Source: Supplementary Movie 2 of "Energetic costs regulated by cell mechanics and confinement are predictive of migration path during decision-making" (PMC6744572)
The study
The authors mould Y-shaped microtracks into 3 mg/ml type I collagen gel, let MDA-MB-231 human breast adenocarcinoma cells migrate in them, and ask how confinement, cell stiffness, matrix stiffness and cellular energy use relate to the path a cell takes.

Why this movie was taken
It is one of the basic examples of a cell meeting a choice of path. A feeder track about 15 µm wide (the single track, lower part of the frame) splits into two branches, about 12 µm and 7 µm wide (upper part); no label marks which is which. The movie is phase contrast, with no fluorescent marker, so brightness does not report any molecule. No drug or knockdown is mentioned for this movie. There is a single panel, with 10 frames 20 min apart; the printed clock (h:min) runs from 00:00 to 03:00. Scale bar 20 µm.

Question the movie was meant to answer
How does a cell behave when it reaches the fork, which branch, if either, does it enter, and how long does this take?

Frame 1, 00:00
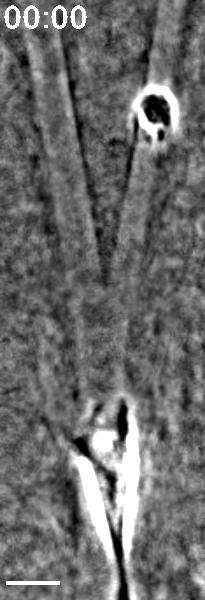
An MDA-MB-231 cell, a mesenchymal-type breast cancer cell, sits in the feeder channel, a preformed path through type I collagen that it can follow without having to digest the matrix. In other work, such cells advance by pushing actin-rich protrusions forward, gripping collagen through integrins, and using actomyosin contraction to bring up the body and release the rear. The nucleus, the largest and stiffest organelle, usually makes a narrow passage costly because it must be deformed. The fork therefore tests whether the cell probes both branches, and whether it settles for the roomier one or squeezes into the tighter one. The branch on the left looks wider, so it is probably the 12 µm one.

The cell has not yet reached the choice: its front lies roughly 45 µm short of the fork, and no protrusion is visible in the junction. It is already polarized, with a broad front spanning most of the channel and a body tapering to a thin tail that leaves the frame, a shape that suggests travel toward the fork, though one frame cannot prove motion. A rounded, strongly refractile body about 16 µm across occupies the presumed narrower branch; it may be a rounded or dying cell, or debris, and could be an obstacle there.

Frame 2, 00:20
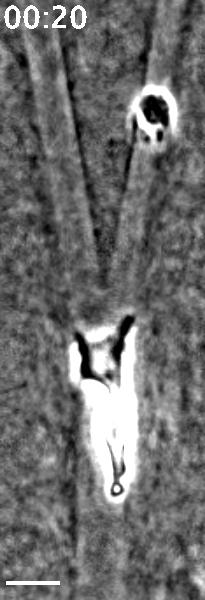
The cell is migrating toward the fork and has released its rear, which confirms the polarity suggested by its shape in the first frame. Its front advanced about 30 µm in 20 min, roughly 1.5 µm/min, and now lies some 12 µm short of the point where the walls split. The tail came forward at least 38 µm, from beyond the frame to a short taper ending in a small knob, so the rear outpaced the front and the cell shortened. Rear adhesions probably let go under actomyosin tension; the brighter, more compact body fits a cell that has contracted and thickened, though phase halo exaggerates this.

The leading edge has two corners, one along each side wall, with the side facing the presumed narrower branch slightly ahead. These are probably sites of wall adhesion. Neither corner has entered a branch, so this small lead is not yet a choice. The rounded body in that branch has stayed put.

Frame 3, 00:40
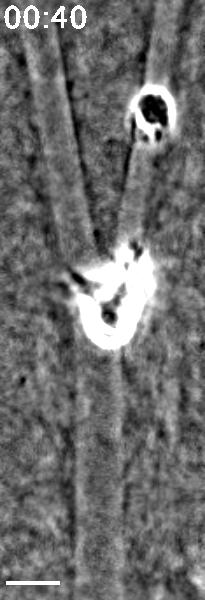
The cell has reached the fork and now probes both branches at once, without committing to either. Its front spans the junction with two arms: a slender, pointed one reaching the outer wall at the mouth of the presumed wider branch, and a thicker, knobbly one already about 15 µm past the wedge inside the presumed narrower branch, about 27 µm beyond the earlier leading corner. The two wall-hugging corners have probably become these competing protrusions, each driven by actin assembly and held by adhesion to collagen. The nearly straight edge between them suggests tension across the front.

The rear advanced faster, about 56 µm (nearly 3 µm/min), shortening the cell from roughly 68 to 39 µm. The knobbed tail is gone, leaving a rounded back, as expected if rear adhesions released under actomyosin contraction. More of the cell's bulk lies toward the narrower branch, but the nucleus cannot be placed confidently inside the bright halo, so this is only a bias. The rounded body ahead remains in place.

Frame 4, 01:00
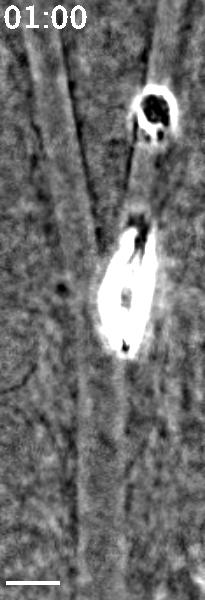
The cell has withdrawn its arm from the presumed wider branch and now extends only toward the presumed narrower one, so probing has given way to a directional bias. Its body has changed from a broad, two-armed form to a spindle aligned with that branch, and its leading tip has gained about 10 µm more, to some 25 µm past the wedge. The losing arm probably lost adhesion or actin support and was pulled in by contraction. A small dark spot remains where that arm's tip had reached. It was absent before the arm arrived, so it is probably a retraction remnant still stuck to the wall.

The front now gains only about 0.5 µm/min, while the rear stays in the feeder and tapers a few micrometres backward. The cell therefore lengthened to about 54 µm, the reverse of the previous interval's rear-led shortening. Its widest part, probably containing the nucleus, remains in the junction. The costly squeeze thus still lies ahead, and the choice could be reversed. The rounded body remains in that branch, without visible contact.

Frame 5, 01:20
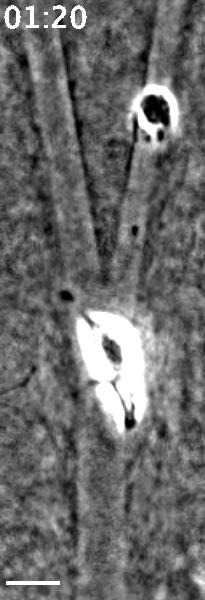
The cell has abandoned the presumed narrower branch and backed into the feeder, reversing its apparent choice. Its leading end withdrew about 37 µm, to some 10 µm short of the wedge between the branches, while its opposite end moved about 28 µm down the feeder. This is whole-body backward movement as well as collapse of an arm. Front adhesions probably failed under contraction while the opposite end gained grip; the slight backward taper at 01:00 may have been an early sign.

The widest part never entered the branch, so resistance to squeezing the nucleus or stiff cell body is a plausible cause, though unproven. The rounded body was still roughly 25 µm beyond the tip, making direct contact an unlikely trigger. The retreating front has left a dark speck on a stretch of branch that was clear before the cell arrived, so this is probably a remnant of the lost protrusion.

The cell's forward corner now leans toward the presumed wider branch, and a short dark line points toward the spot at that mouth. The spot is larger and has shifted about 3 µm toward the cell, which favours a thin tether under tension, left from the earlier arm, over fresh probing. Neither branch is occupied.

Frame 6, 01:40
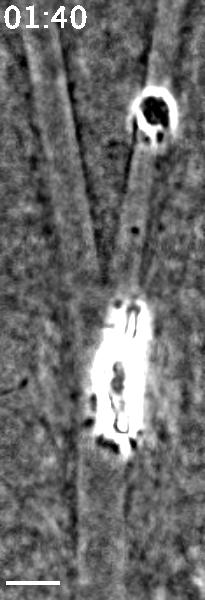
The cell is stretching in both directions within the feeder and remains undecided, with its polarity apparently contested between two ends. It lengthened from about 45 to 58 µm: the fork-facing end regained only about 4 µm, while the opposite end moved roughly 9 µm farther down the feeder. Retreat has thus slowed sharply, and the body has straightened along the channel. Both ends probably have some grip, so contraction no longer pulls the whole cell one way.

The fork-facing end has swung back toward the presumed narrower branch, as a blunt front still short of its mouth, so the lean toward the wider branch at 01:20 did not become entry. The dark line and the spot at that mouth are gone, consistent with a tether being reeled in, although a drifting remnant is possible. Several dark knobs now fringe the feeder-side end; they may be small protrusions or blebs, but phase contrast cannot separate these from retraction remnants.

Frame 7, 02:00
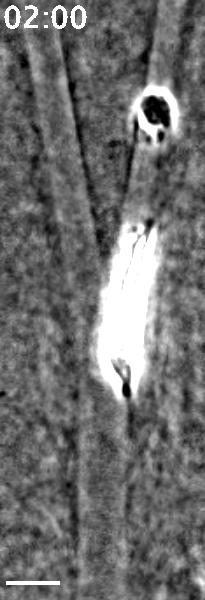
The cell has repolarized toward the fork and is entering the presumed narrower branch again, ending the stalemate between its two ends. Its front advanced about 28 µm (roughly 1.4 µm/min), reaching some 20 µm past the wedge, near the depth of its first attempt. Its rear also moved forward about 21 µm, so this is whole-body migration, although the faster front stretched the cell to about 65 µm.

The feeder-side end has lost its fringe of knobs and narrowed to a single dark-tipped taper near one wall. It therefore behaves as a tail again, probably because its grip yielded to contraction while the front gained traction. The front is now a broad, two-pronged wedge spanning the branch, which may allow adhesion to both walls, though halo exaggerates its width. No arm tests the wider branch. The widest part remains below the wedge, so the nucleus has probably not yet entered and reversal remains possible. The rounded body is still about 30 µm ahead, without visible contact.

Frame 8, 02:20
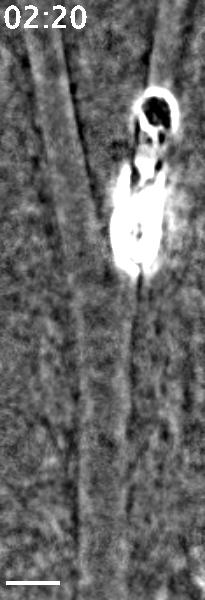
The cell has drawn essentially its whole body into the presumed narrower branch, turning its second attempt into an entry. Its rear advanced about 45 µm (over 2 µm/min), leaving the feeder and reaching the branch mouth, while the front gained roughly 25 µm, shortening the cell from about 65 to 43 µm. As at 00:40, rear release under actomyosin contraction probably delivered the bulk, but this time into the branch. The nucleus has therefore probably passed the entrance, although halo hides it and exaggerates body width, so neither nuclear squeezing nor widening of the soft collagen walls can be measured.

Two prongs extend the front along opposite walls, probably gripping both. Between them, bright material now spans most of the gap to the rounded body, suggesting first contact, though overlapping halos could mimic a bridge. That body has not moved and may now obstruct the cell. A dark line about 9 µm long trails from the rear into the junction, where no such line lay before the cell passed. It is probably a retraction fibre, the last wall attachment of the released tail.

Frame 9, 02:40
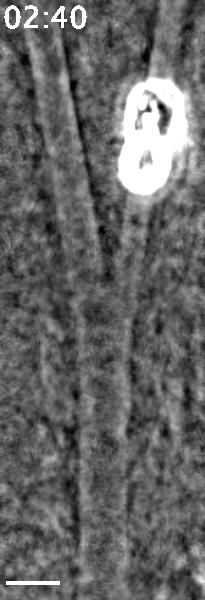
The cell has completed its entry into the presumed narrower branch and has run up against the rounded body. Its rear advanced about 30 µm (1.5 µm/min) and now lies a little over 30 µm past the wedge, while the far edge of the pair moved only about 3 µm. Contraction of the rear has probably packed the cell against this obstacle, changing a two-pronged, elongated form into a compact, rounded one. The pair's figure-of-eight outline is not evidence of division, because the upper lobe was already there.

Contact now looks convincing: the outline around the body has broadened and bright material crosses its formerly dark interior, so the cell's front may be overlapping or wrapping it, although merged halos or changes in that body could look similar.

The vacated branch looks clearly narrower than the other, supporting its identity as the 7 µm track, although the phase-bright edges are too soft for exact widths. The nucleus has therefore very probably passed the entrance, but halo still prevents judging how far it or the walls deformed.

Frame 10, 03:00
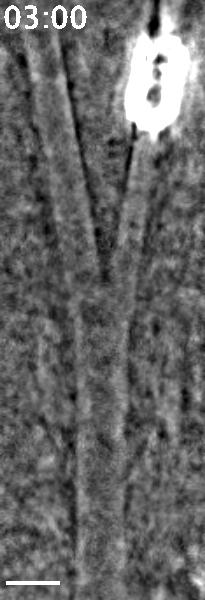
The cell keeps migrating up the presumed narrower branch, and the rounded body no longer blocks it. The rear of the pair advanced about 21 µm (1 µm/min), to just over 50 µm past the wedge, and the far edge about 16 µm. A new dark process now runs ahead inside the track, flanked by bright material, and reaches the edge of view at least 13 µm beyond the bulk. The mass is therefore probably led by a fresh protrusion, and the "obstacle" of the last two notes was at most temporary.

The figure-of-eight has become one elongated outline about 37 µm long. Its area, halo included, is no larger than the cell alone covered earlier, so the two probably overlap rather than lie end to end. The cell may be riding over or wrapping the body; pushing it ahead is less likely but not excluded, and if the body is a living cell, both may be moving and the new process could belong to either. Merged halos hide which, so fusion or engulfment cannot be claimed. A short pointed rear fits renewed tail retraction.

The cell thus took about 100 min from reaching the fork to bringing its rear to the branch mouth, with one reversal, and left the wider branch unused apart from its early probe. One cell cannot establish a preference, particularly with another body in the chosen track.

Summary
An MDA-MB-231 cell can follow a preformed collagen track without digesting the matrix. It advances by probably coupling actin-driven protrusion, adhesion to the walls and actomyosin contraction of its rear; none of these molecules was labelled. The cell moved up the feeder from 00:00 and reached the fork by 00:40, shortening from about 68 to 39 µm as its rear caught up and sending an arm toward each branch. By 01:00 it had dropped the arm toward the wider branch and extended about 25 µm into the narrower one, but its widest part stayed in the junction. It then backed into the feeder (01:20) and stretched between two active-looking ends (01:40). By 02:00 it had repolarized and re-entered the same branch, and by 02:20 its rear had reached the branch mouth, trailing a probable retraction fibre. It met a rounded body there, was compact against it at 02:40, and at 03:00 the merged mass had advanced farther, with a new process ahead of it.

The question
The movie answers this clearly for this one cell, and only partly as a general rule. The cell probed both branches (00:40), tried the narrower one (01:00), withdrew (01:20, 01:40), then entered that branch (02:00, 02:20) and continued along it (02:40, 03:00). From reaching the fork to having its rear at the branch mouth took about 100 min, give or take 20 min at this sampling. The wider branch was probed but never occupied. The chosen branch looks the narrower of the two, and the published movie description confirms it as the 7 µm track. In the study's companion movies, one cell entered a 12 µm branch and another a 7 µm branch after two-armed probing, neither with a retreat, so reversal is not a necessary step of narrow entry. The movie does not show why the cell chose as it did: one cell gives no preference, energy use was not measured, and the chosen branch held another body.

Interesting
1. The cell retreated, then returned to the branch it had already tried. Its first protrusion may have left adhesive material or altered collagen: a dark speck stayed in that branch until 01:40, while the remnant at the wider mouth was gone by then. In other work, MDCK cells on flat fibronectin lines leave footprints that draw them back to visited ground [PMC8257581]. The return is clear, but memory here is speculative. Label membrane, integrins and collagen, and compare repeat choices with first choices.

2. Front and rear alternated, so the cell lengthened and shortened repeatedly, and both attempts began with a leading tip while the bulk stayed behind. The nucleus may set the point of commitment, or the cell may widen the track: fibrosarcoma cells push soft, narrow collagen tracks outward by actomyosin contraction [PMC9110550]. The length changes are well supported; the nuclear and wall roles are only plausible. Image a nuclear marker with myosin light chain and the collagen, and alter lamin A/C or inhibit ROCK.

3. The rounded body stayed put until the cell arrived, then its site was overrun and the merged outline covered no more area than the cell alone had. The cell may have overridden, wrapped or pushed it, or the body may have moved itself or attracted the cell. Contact is likely and overlap probable; the mechanism is unknown. Use two-colour cells with a viability dye, confocal imaging, and empty tracks or inert beads as controls.

